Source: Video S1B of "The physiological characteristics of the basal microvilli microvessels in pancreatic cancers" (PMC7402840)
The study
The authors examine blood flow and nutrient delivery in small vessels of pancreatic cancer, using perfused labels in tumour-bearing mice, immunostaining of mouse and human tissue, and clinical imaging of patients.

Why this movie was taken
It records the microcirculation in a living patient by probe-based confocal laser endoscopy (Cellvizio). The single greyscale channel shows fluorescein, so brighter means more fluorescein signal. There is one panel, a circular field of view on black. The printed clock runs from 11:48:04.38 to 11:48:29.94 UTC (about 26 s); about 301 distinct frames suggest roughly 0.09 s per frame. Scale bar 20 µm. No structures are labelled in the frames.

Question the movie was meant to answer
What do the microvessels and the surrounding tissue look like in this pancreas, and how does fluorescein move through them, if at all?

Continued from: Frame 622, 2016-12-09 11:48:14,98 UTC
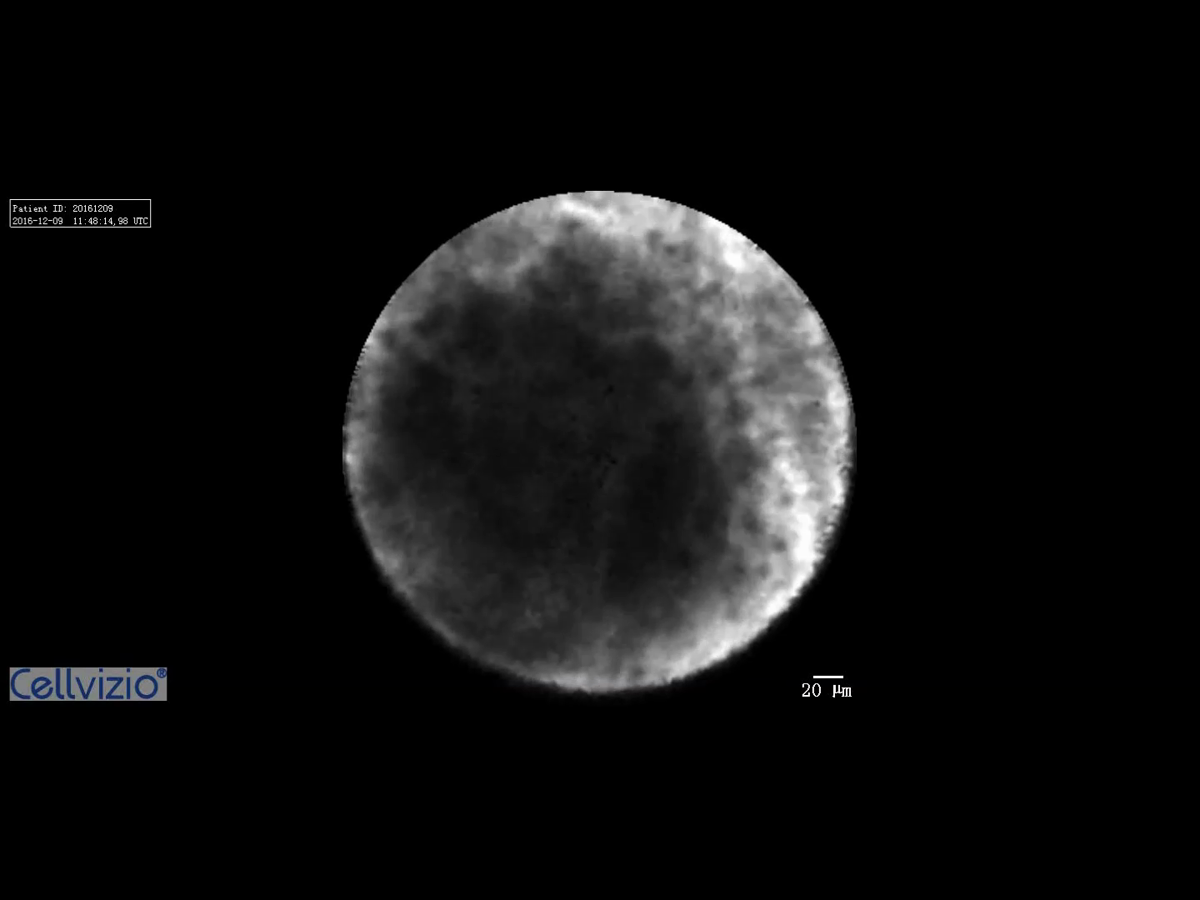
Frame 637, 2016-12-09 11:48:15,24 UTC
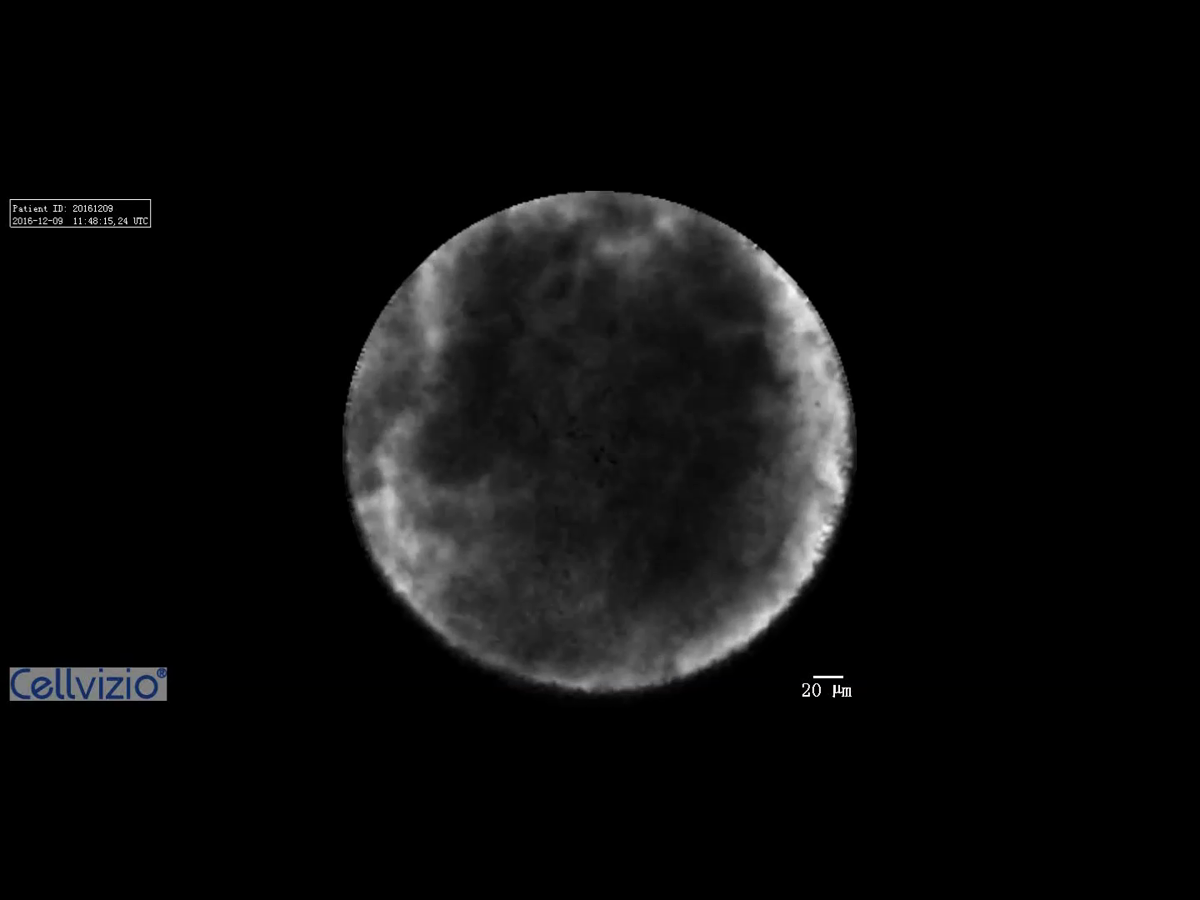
The pancreas slides sideways under the probe, its fastest movement of this stretch falling mid-interval, and carries its fluorescein pattern some 70–75 µm in about a quarter second. The mesh of dye-outlined cells leaves at the leading side, so the darkening there is displacement rather than washout. A faint strand stays joined to the same corner of the patch border throughout, as a septum, basement membrane or small vessel anchored there would.

The patch's opposite margin now comes into view: a bright band runs along a dark lobe with a fairly sharp, curved edge, beside a round dark body about 15–20 µm across. Late in the slide this side moves only about half as far as tissue near the upper border, suggesting stretch or shear. With structured margins on both sides, the patch looks more like a real compartment roughly 230 µm wide. Faint strands inside it, one enclosing a small dark body, travel with the tissue, favouring cells or dense stroma over empty lumen. No red-cell shadows reveal flow.

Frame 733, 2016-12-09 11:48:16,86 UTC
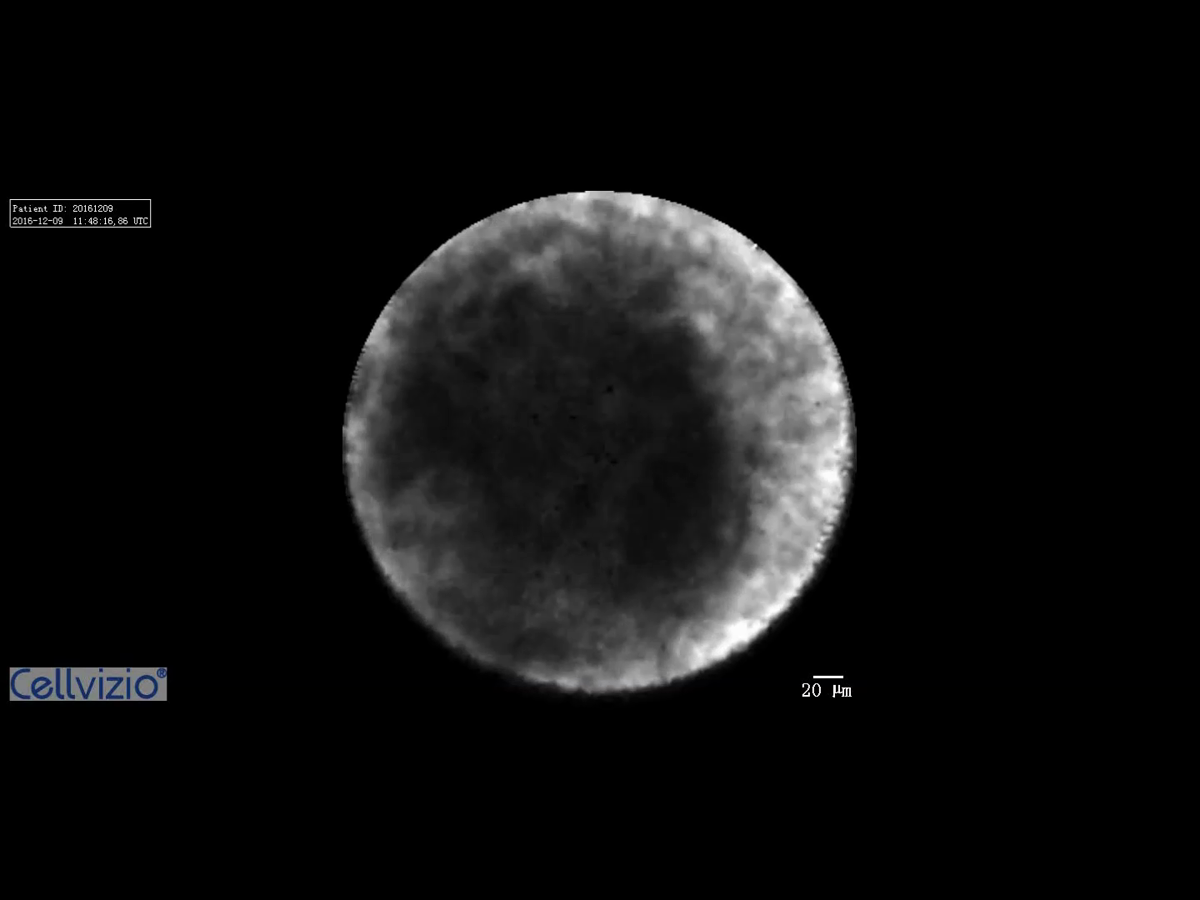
The pancreas reverses its slide and draws the dye-outlined mesh back under the probe, which supports my reading that its earlier loss was displacement rather than washout. The tissue first drifts on by about 15–25 µm over three quarters of a second. It then returns by some 70–80 µm in under a second, moving quickly, slowing, then speeding up again. The outward drift comes in small jerks near 15.3 and 15.9 s on the clock, and the slow phase of the return falls near 16.6 s. Those steps are about 0.6–0.7 s apart, as a heartbeat riding on slower breathing or hand motion would give, though three steps prove little.

Through both directions the faint strand stays joined to the same corner of the patch border, so it is probably an anchored septum, basement membrane or small vessel. The lobe on the opposite side shifts the same way, somewhat less far, and its bright band leaves view. The patch therefore moves largely as one compartment with some stretch.

The returning tissue is brighter around dark spots roughly 10 µm across, probably cells amid leaked dye; better contact could add to this. The patch interior stays dim, with no sign of dye entering, and no red-cell shadows reveal flow.

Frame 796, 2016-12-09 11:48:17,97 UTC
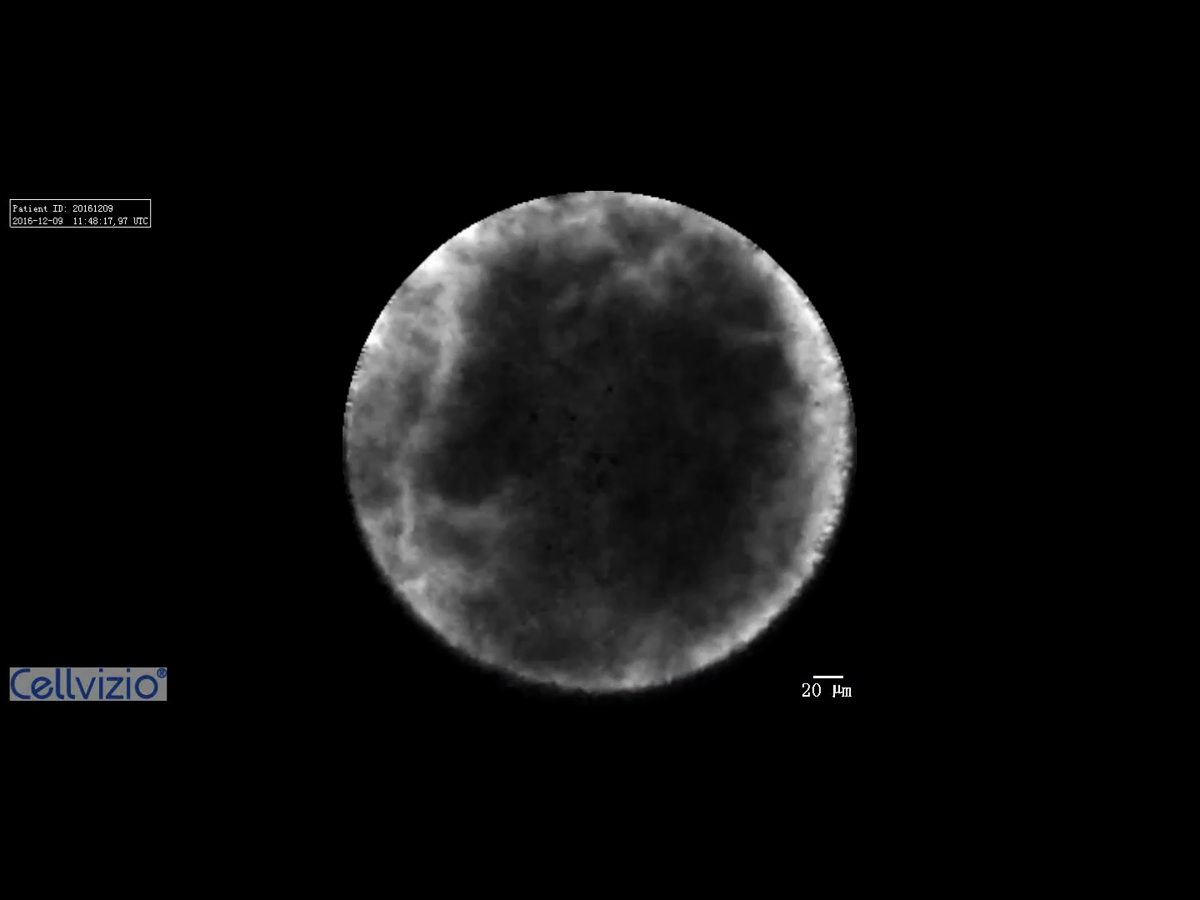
The pancreas ends its inward swing and slides back, exposing the same anatomy as almost three seconds earlier, as expected of stable tissue rocking under the probe. For 0.6 s the dye-outlined mesh creeps some 15 µm further over the patch, hesitates, then begins to withdraw. In the last quarter second the patch border moves about 50 µm, far too fast and coherent for dye clearance.

The opposite side follows by roughly 40 µm, so the compartment moves nearly as a whole. Its bright band returns, over 100 µm long and tapering from about 15 to 6 µm, with side strands around a dark body. This could be stroma holding leaked dye around a gland or cell nest, or a vessel; no red-cell shadows can be followed.

The mesh encloses dark spots roughly 10 µm across, probably cells. They look drawn out sideways as the slide begins, probably from scanning during motion rather than a change in cell shape. The patch interior remains dim, showing no dye uptake.

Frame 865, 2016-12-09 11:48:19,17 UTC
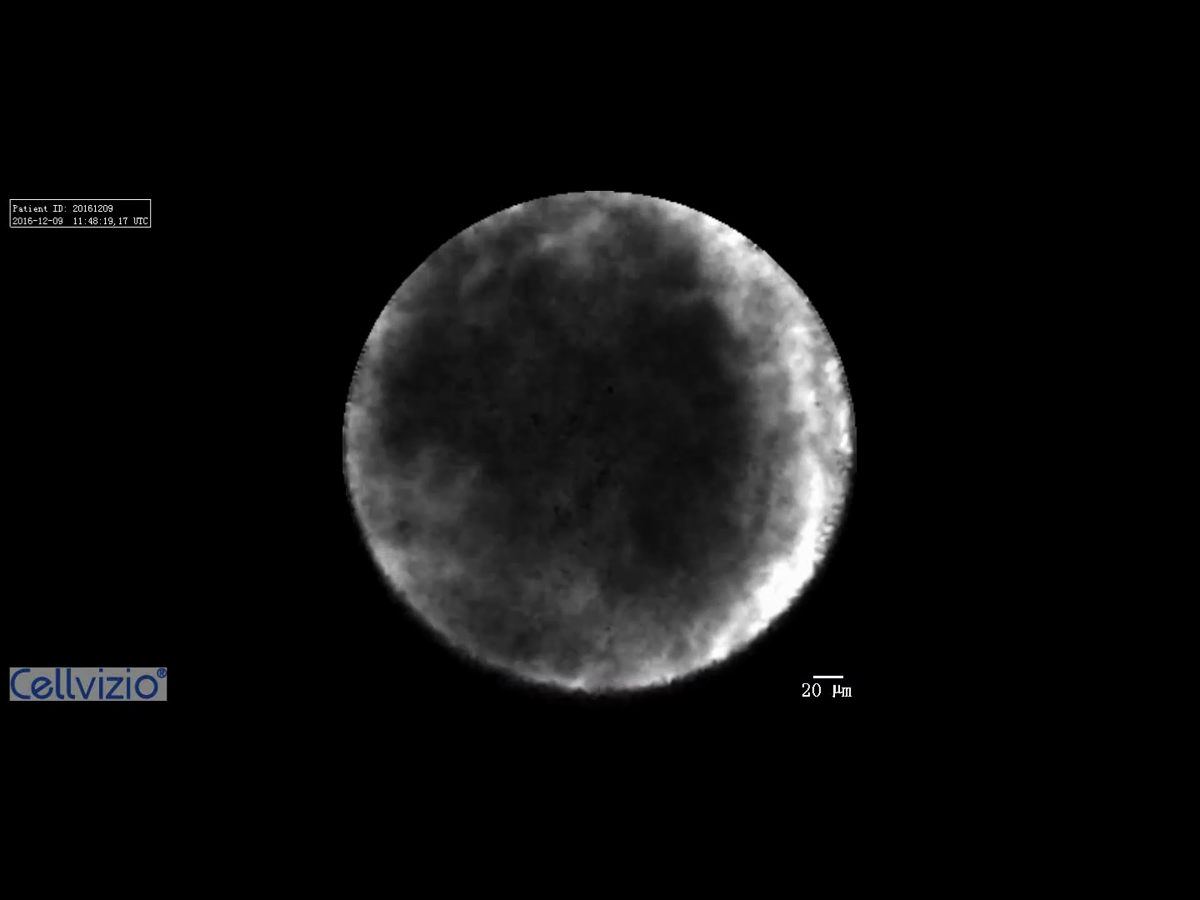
The pancreas finishes its outward slide and swings back, so tissue already loaded with fluorescein again edges over the dye-poor patch. The strand anchored at the patch's corner moves outward about 10 µm more in the first 0.2 s, creeps back by a similar amount over the next 0.6 s, then travels inward roughly 45 µm in the last 0.4 s. The opposite margin ends up shifted the same way and its bright band leaves view, consistent with one compartment carried by breathing, pulse or hand.

Before the faster movement, a small loop about 30 µm across is clearer inside the patch, near its upper border. It is probably a gland profile, cell cluster or fold outlined by dye, and supports organised tissue there rather than an empty lumen.

The returning border tissue has bright streaks roughly parallel to the patch edge, as layered stroma holding leaked dye might look, though a vessel is possible. No red-cell shadows travel along them. The patch core stays dim, with no dye uptake evident.

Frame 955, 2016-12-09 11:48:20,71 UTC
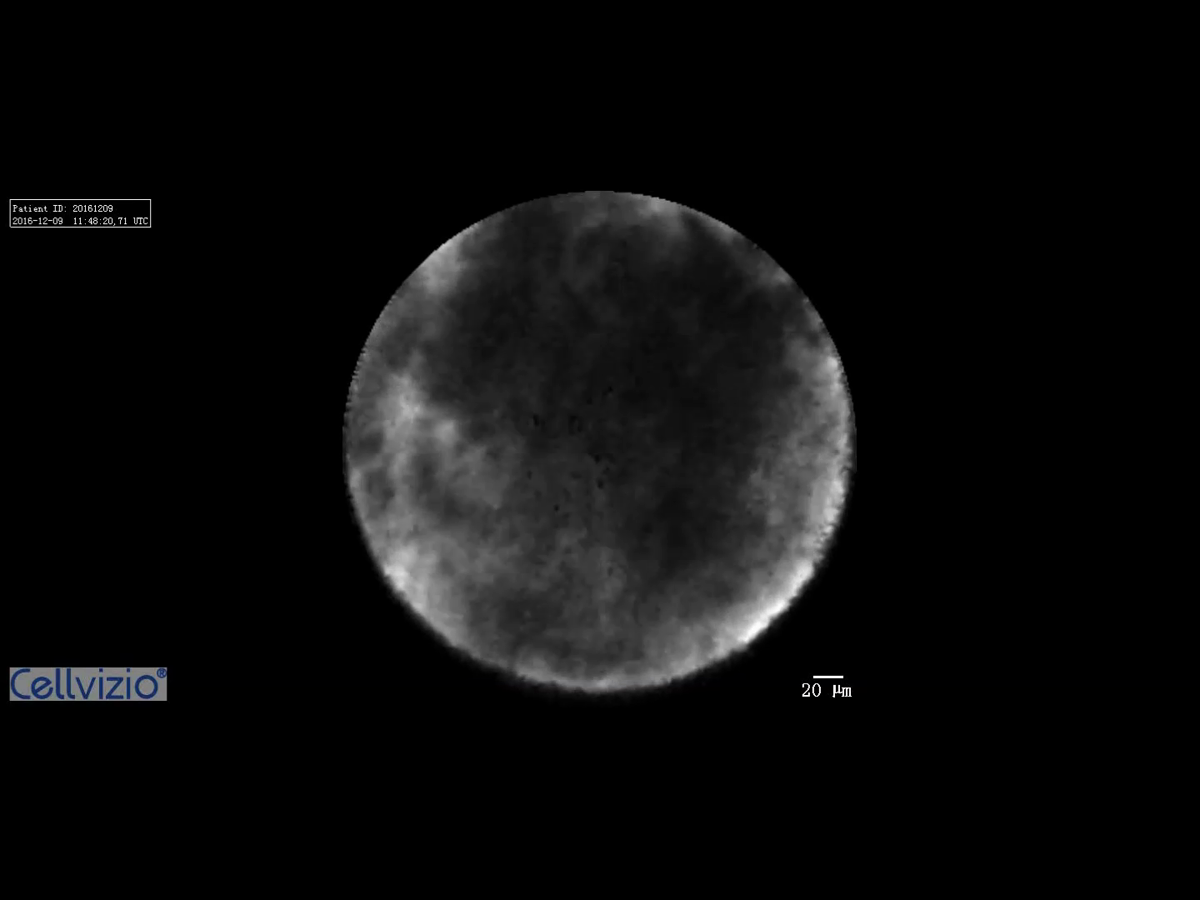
The pancreas completes another inward swing and slides back, carrying its existing fluorescein pattern without visible filling or washout. The anchored strand creeps inward and slightly down for a quarter second and pauses, then travels outward about 45–50 µm in half a second before nearly stopping. Inward turning points fall near 17.4 and 19.2 s on the clock, about two seconds apart and somewhat closer than the earlier pair of advances. I therefore dismissed a rhythm too readily; rapid breathing is plausible, though hand motion or a pulse remains possible.

At the inward turn, the dye-rich border resolves into a mesh around dark spots roughly 5–15 µm across, probably cells amid leaked dye. As it withdraws, the opposite bright band returns with branches around similar-sized dark bodies. The loop near the patch's upper border travels with the strand and keeps its shape, so it is probably a real gland profile, cell cluster or fold rather than a passing contact effect. The patch core remains dim, and no red-cell shadows show flow.

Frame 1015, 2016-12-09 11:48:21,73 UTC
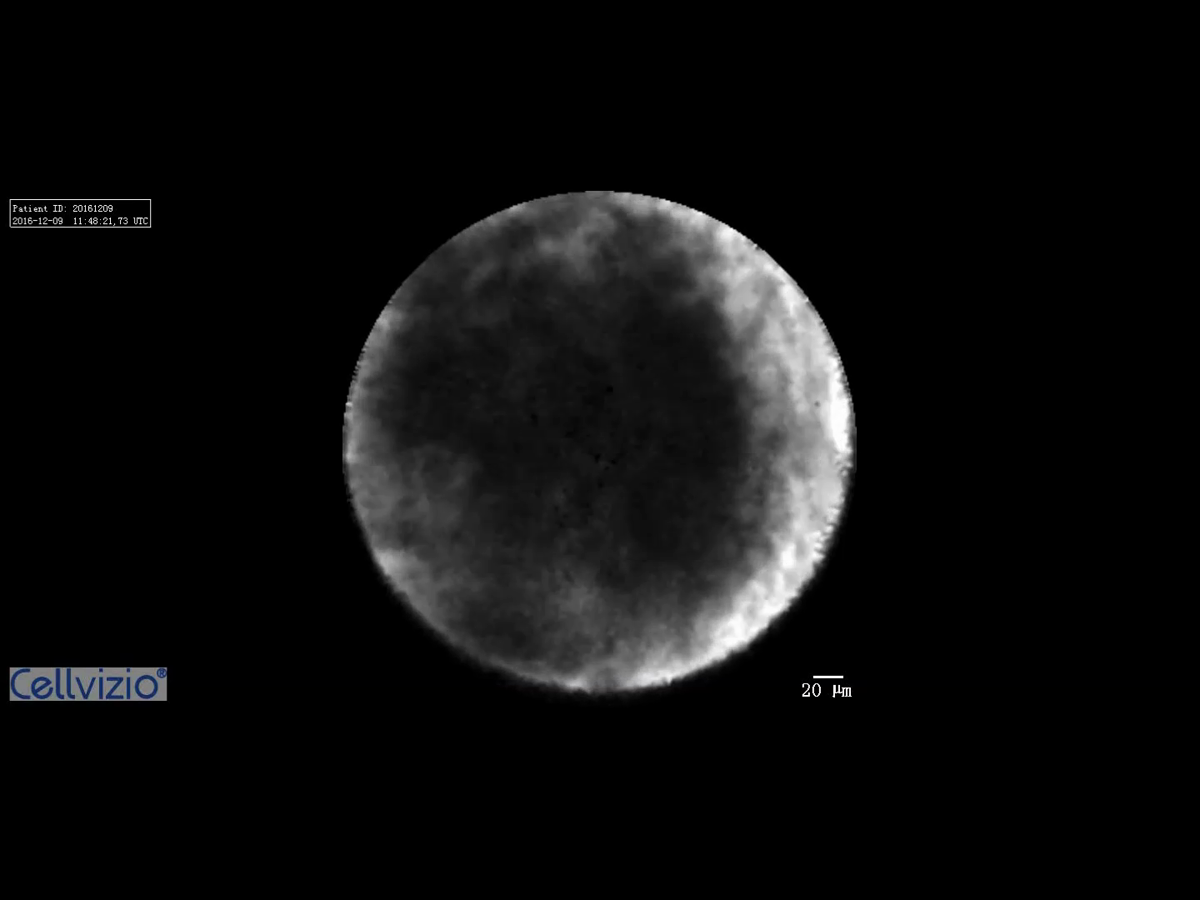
The pancreas swings inward again, drawing fluorescein-loaded border tissue over the probe. The strand anchored at the patch's corner travels about 70 µm in just under a second: quickly at first, slower through the middle, then quickly again. The upper border shifts about 60 µm the same way and the branched band on the opposite side slides out of view, so the compartment again moves largely as one. The return comes roughly on time, but the tissue is still moving inward at 21.7 s, later than a strict two-second cycle predicts. The swing is checked near 20.7 s and slows again near 21.4 s. These steps are about 0.7 s apart, like those seen around 16 s, so a pulse near 90 beats per minute superimposed on breathing probably explains the halting course.

The incoming border shows dark spots about 10 µm across in bright matrix, probably cells surrounded by leaked dye. The patch and the tissue opposite darken meanwhile, probably from changed contact, depth or display scaling rather than washout. The patch core shows no dye uptake, and no red-cell shadows show flow.

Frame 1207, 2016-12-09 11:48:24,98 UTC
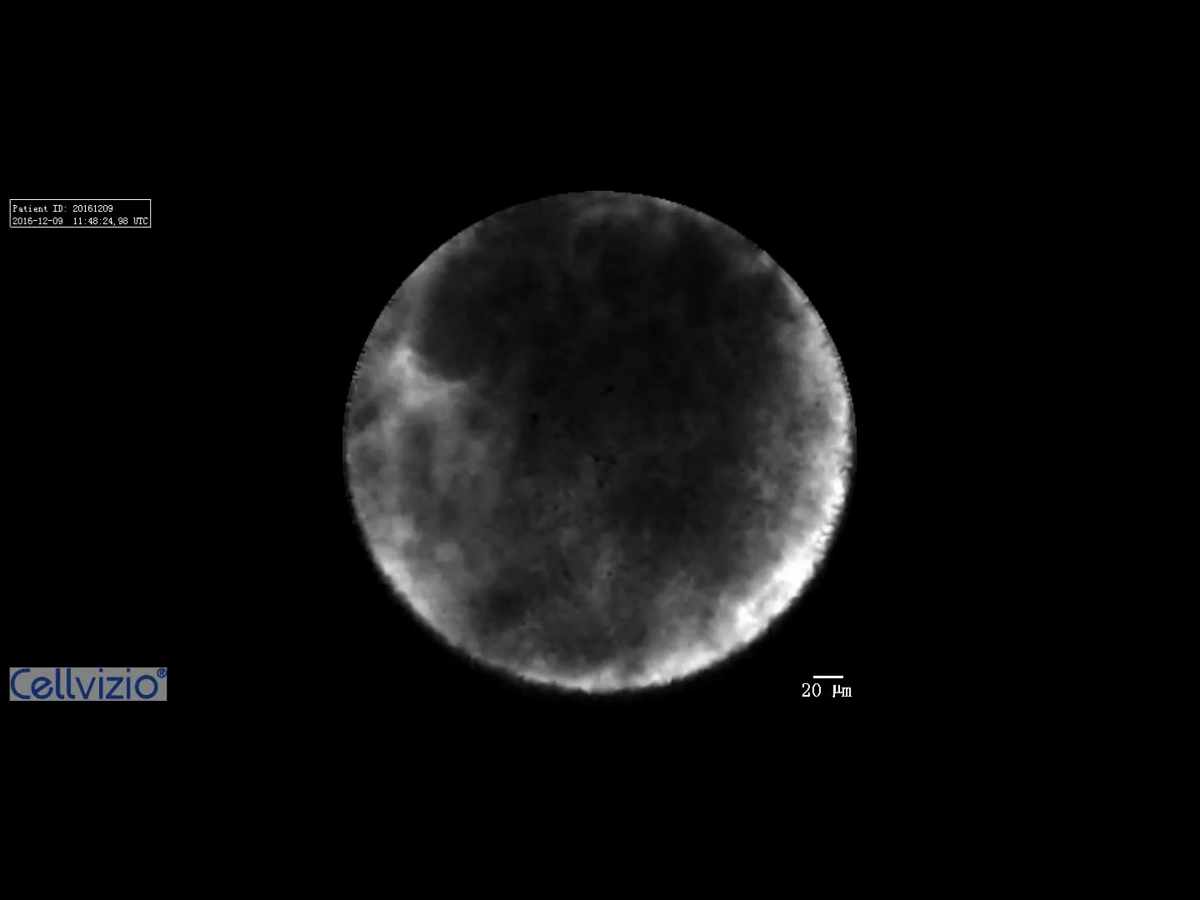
The pancreas keeps rocking under the probe and now also drifts along a second direction, so the same dye-poor compartment is cut at a different place. The inward swing ends near 22.0 s on the clock. Tissue at the upper border then moves outward 60–70 µm by 22.9 s, returns nearly as far by 23.4 s, lingers, and withdraws about 40 µm over the last second. Outward jerks come near 22.1, 22.8, 23.5, 24.2 and 24.8 s. That spacing of about 0.7 s fits a pulse near 90 beats per minute on top of slower breathing or hand motion; in healthy people the heartbeat displaces the pancreas by 0.24–1.59 mm (PMC10764702). Such a pulse would show arterial pressure pushing the organ, not flow in these microvessels.

During the last withdrawal the tissue also climbs. The dark lobe opposite ends roughly 50 µm above its 22.8 s position, against about 30 µm for the strand, so the compartment probably rotates or stretches.

This brings up a bright band under the lobe, with strands separating elongated dark bodies about 15 by 30 µm. Stroma holding leaked dye between glands or cell nests fits best, though the strands could include capillaries. The patch core still takes up no evident dye, and no red-cell shadows reveal flow.

